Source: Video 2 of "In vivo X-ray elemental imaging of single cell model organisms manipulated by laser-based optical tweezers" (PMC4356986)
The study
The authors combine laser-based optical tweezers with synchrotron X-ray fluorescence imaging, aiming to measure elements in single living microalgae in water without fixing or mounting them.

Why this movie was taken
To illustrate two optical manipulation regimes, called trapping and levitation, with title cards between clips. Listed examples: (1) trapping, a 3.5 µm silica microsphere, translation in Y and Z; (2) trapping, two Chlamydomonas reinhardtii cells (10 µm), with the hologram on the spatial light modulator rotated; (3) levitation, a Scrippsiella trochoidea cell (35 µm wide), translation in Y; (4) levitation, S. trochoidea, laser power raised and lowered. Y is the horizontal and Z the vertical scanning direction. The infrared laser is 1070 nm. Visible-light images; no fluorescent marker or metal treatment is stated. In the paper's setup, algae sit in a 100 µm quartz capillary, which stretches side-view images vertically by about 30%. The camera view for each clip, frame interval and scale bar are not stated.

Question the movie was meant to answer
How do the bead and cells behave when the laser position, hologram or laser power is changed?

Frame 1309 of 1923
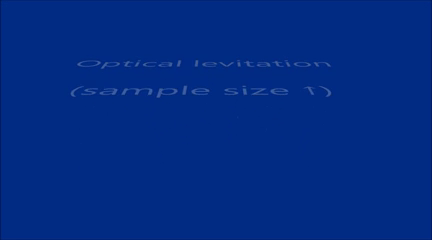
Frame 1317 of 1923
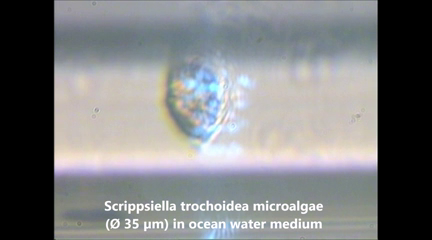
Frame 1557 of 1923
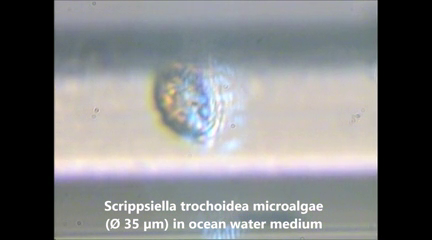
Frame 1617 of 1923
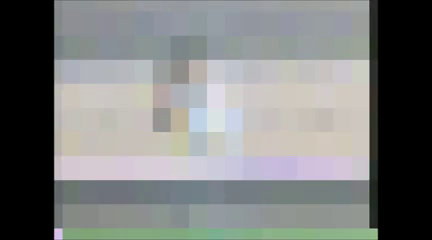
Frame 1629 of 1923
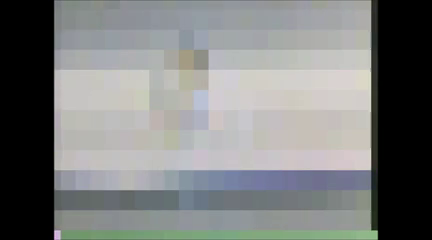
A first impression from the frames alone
The cell may pivot about its pointed end, which stays nearly fixed while the body swings from side to side. Across the sampled frames the body shifts to one side (1429), back (1483), then to the other side (1538, 1557) and back (1593). The lower tip seems to move much less than the body centre. The notes describe displacement and tilt on a soft spring. A nearly fixed tip would instead mean that the sideways hold acts mostly at the pointed end, perhaps because the beam is narrower there, while drag acts on the broad half. A tether from the tip to the quartz is unlikely, because the quartz travels several cell widths while the tip stays put. The tip is hard to define in the displaced views, so this is a candidate only.

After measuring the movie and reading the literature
Laser-held alga leans around its still tip
When the water-filled tube around one laser-levitated alga slid sideways, the cell body shifted the way the tube moved while its pointed lower end stayed almost in place; in the two rightward runs this was a tilt about the tip, but in the leftward run the outline did not fit a simple tilt.

The test that went against a simple pivot comes first. If the cell only turned about its tip, its outline should fit such a turn in every run. It does in 20 of 22 frames of the two rightward runs, better than sideways sliding does. In the leftward run it does in 0 of 21. All of this is one cell; the other movie is a CAD animation, so there is no repeat.

What is seen: a Scrippsiella cell hangs tip-down in an upward infrared beam while its capillary is slid right, paused, slid right, paused and slid left. The beam entry glow stays at about x=220. The left edge of the body averages 163 px at rest, 169 and 176 in the rightward runs and 150 leftward. The small knob at the pointed end lies within 197-203 px by eye, with tracked medians of 199, 197, 201 and 203. Without any filtering its spread is 4.6 px against 10.2 px for the body. The tip therefore moves much less than the body in 3 of 3 runs, and the body recovers at 3 of 3 pauses.

Is the knob only scattered light? In the rightward runs, no: scatter patches stay fixed beside it, while the knob belongs to the outline and is plain in the power-change clip. In the leftward run I am less sure, because the knob was matched mainly with templates from that run, the outline is blunter, and a rough edge-intersection estimate disagreed. Roll or out-of-plane tilt probably contributes there.

The cause is untested. Displacement along the capillary's motion, with recovery at pauses, fits drag from carried water against an optical hold. A tether is excluded. Rightward lean grows with speed (r=0.60), but leftward shift stays near constant as speed falls, which leaves room for rubbing on the upper wall; the authors pressed cells there during scans and the cell top is lost in a dark band. A grip mainly at the tip is not shown: no beam waist is visible, the glow lies about 20 px to the side, and a hold spread along the cell could also leave one end still (inference).

The paper's text, Figs 1-4, S3 and S5 report no lean or pivot, only a static stability test. Drag tilt of levitated bodies is known, the nearest opened case being a magnetic microrobot. What remains new is modest: a nearly still tip, with tilt about it in two of three runs, in one levitated alga.

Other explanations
1. Hold concentrated at the pointed end (first reader): allowed by the still tip, no independent support. About 0.12; a special case of the best explanation.
2. Drag or friction at the upper wall: the paper pushed cells against that wall for scans, the cell top merges with the upper dark band, and the speed-independent leftward displacement would suit friction. Against: recovery at 3 of 3 pauses and no visible sticking; scaling from Fig. 3a suggests 15-20 µm of water above the cell (rough inference). About 0.17.
3. Apparent tip is a beam-fixed scatter patch or another edge feature: the blue-white patches are fixed at x about 205-245, but the yellow-green nub is a separate part of the outline, and the same knob is clear in clip 4. Rejected for the rightward runs; for the leftward run about 0.15, because the nub there was matched mainly with its own templates.
4. Roll or out-of-plane tilt changing the outline: likely contributes in the leftward run (blunter outline, failed pivot fit), not measured; does not explain the sideways body shift.
5. Tether to the quartz: excluded by capillary travel of several cell widths.
6. Swimming: about 0.04, since shift and recovery follow the capillary.
7. Lens distortion: vertical stretch only, cannot make sideways shift.

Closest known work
Nearest opened: PMC6082291 (passages), a magnetically levitated microrobot that tilts its head when moved sideways in liquid, from drag and lag behind its magnet. Same: drag tilt of a levitated body. Different: magnetic, millimetre scale, no cell, no pivot at a tip. What is left as new: the tip staying nearly still in one optically levitated pointed cell.
PMC4356986 (source, opened): same clip, lean not mentioned.
PMC13671685 (opened, passages): computed lateral and rotational stiffness of trapped red cells by shape; no drag-driven pivot.
PMC6894773 (opened, passages): simulations of non-spherical particles in tweezers with sphere-based drag; no tip pivot in the passages read.
PMC5318951, PMC10368044 (titles and abstracts only): forces on trapped rods; red-cell tilt by three beams.
None of the 9 searches returned a levitated dinoflagellate leaning about its apex; only open papers were searched.

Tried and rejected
Tilt angle from the local rigid fit: withdrawn for the left run, since other starting points give other minima and translation fits better. Two-edge intersection as tip: unstable, below the visible tip, and it disagreed with a still tip in the left run. Greenness maximum: jumps to scatter spots. Single-debris tracking: lost near the cell and beam. Lean against speed to separate viscous drag from friction: inconclusive (r=0.60 rightward, -0.33 leftward with 6 intervals). Beam width against height: no waist measurable.

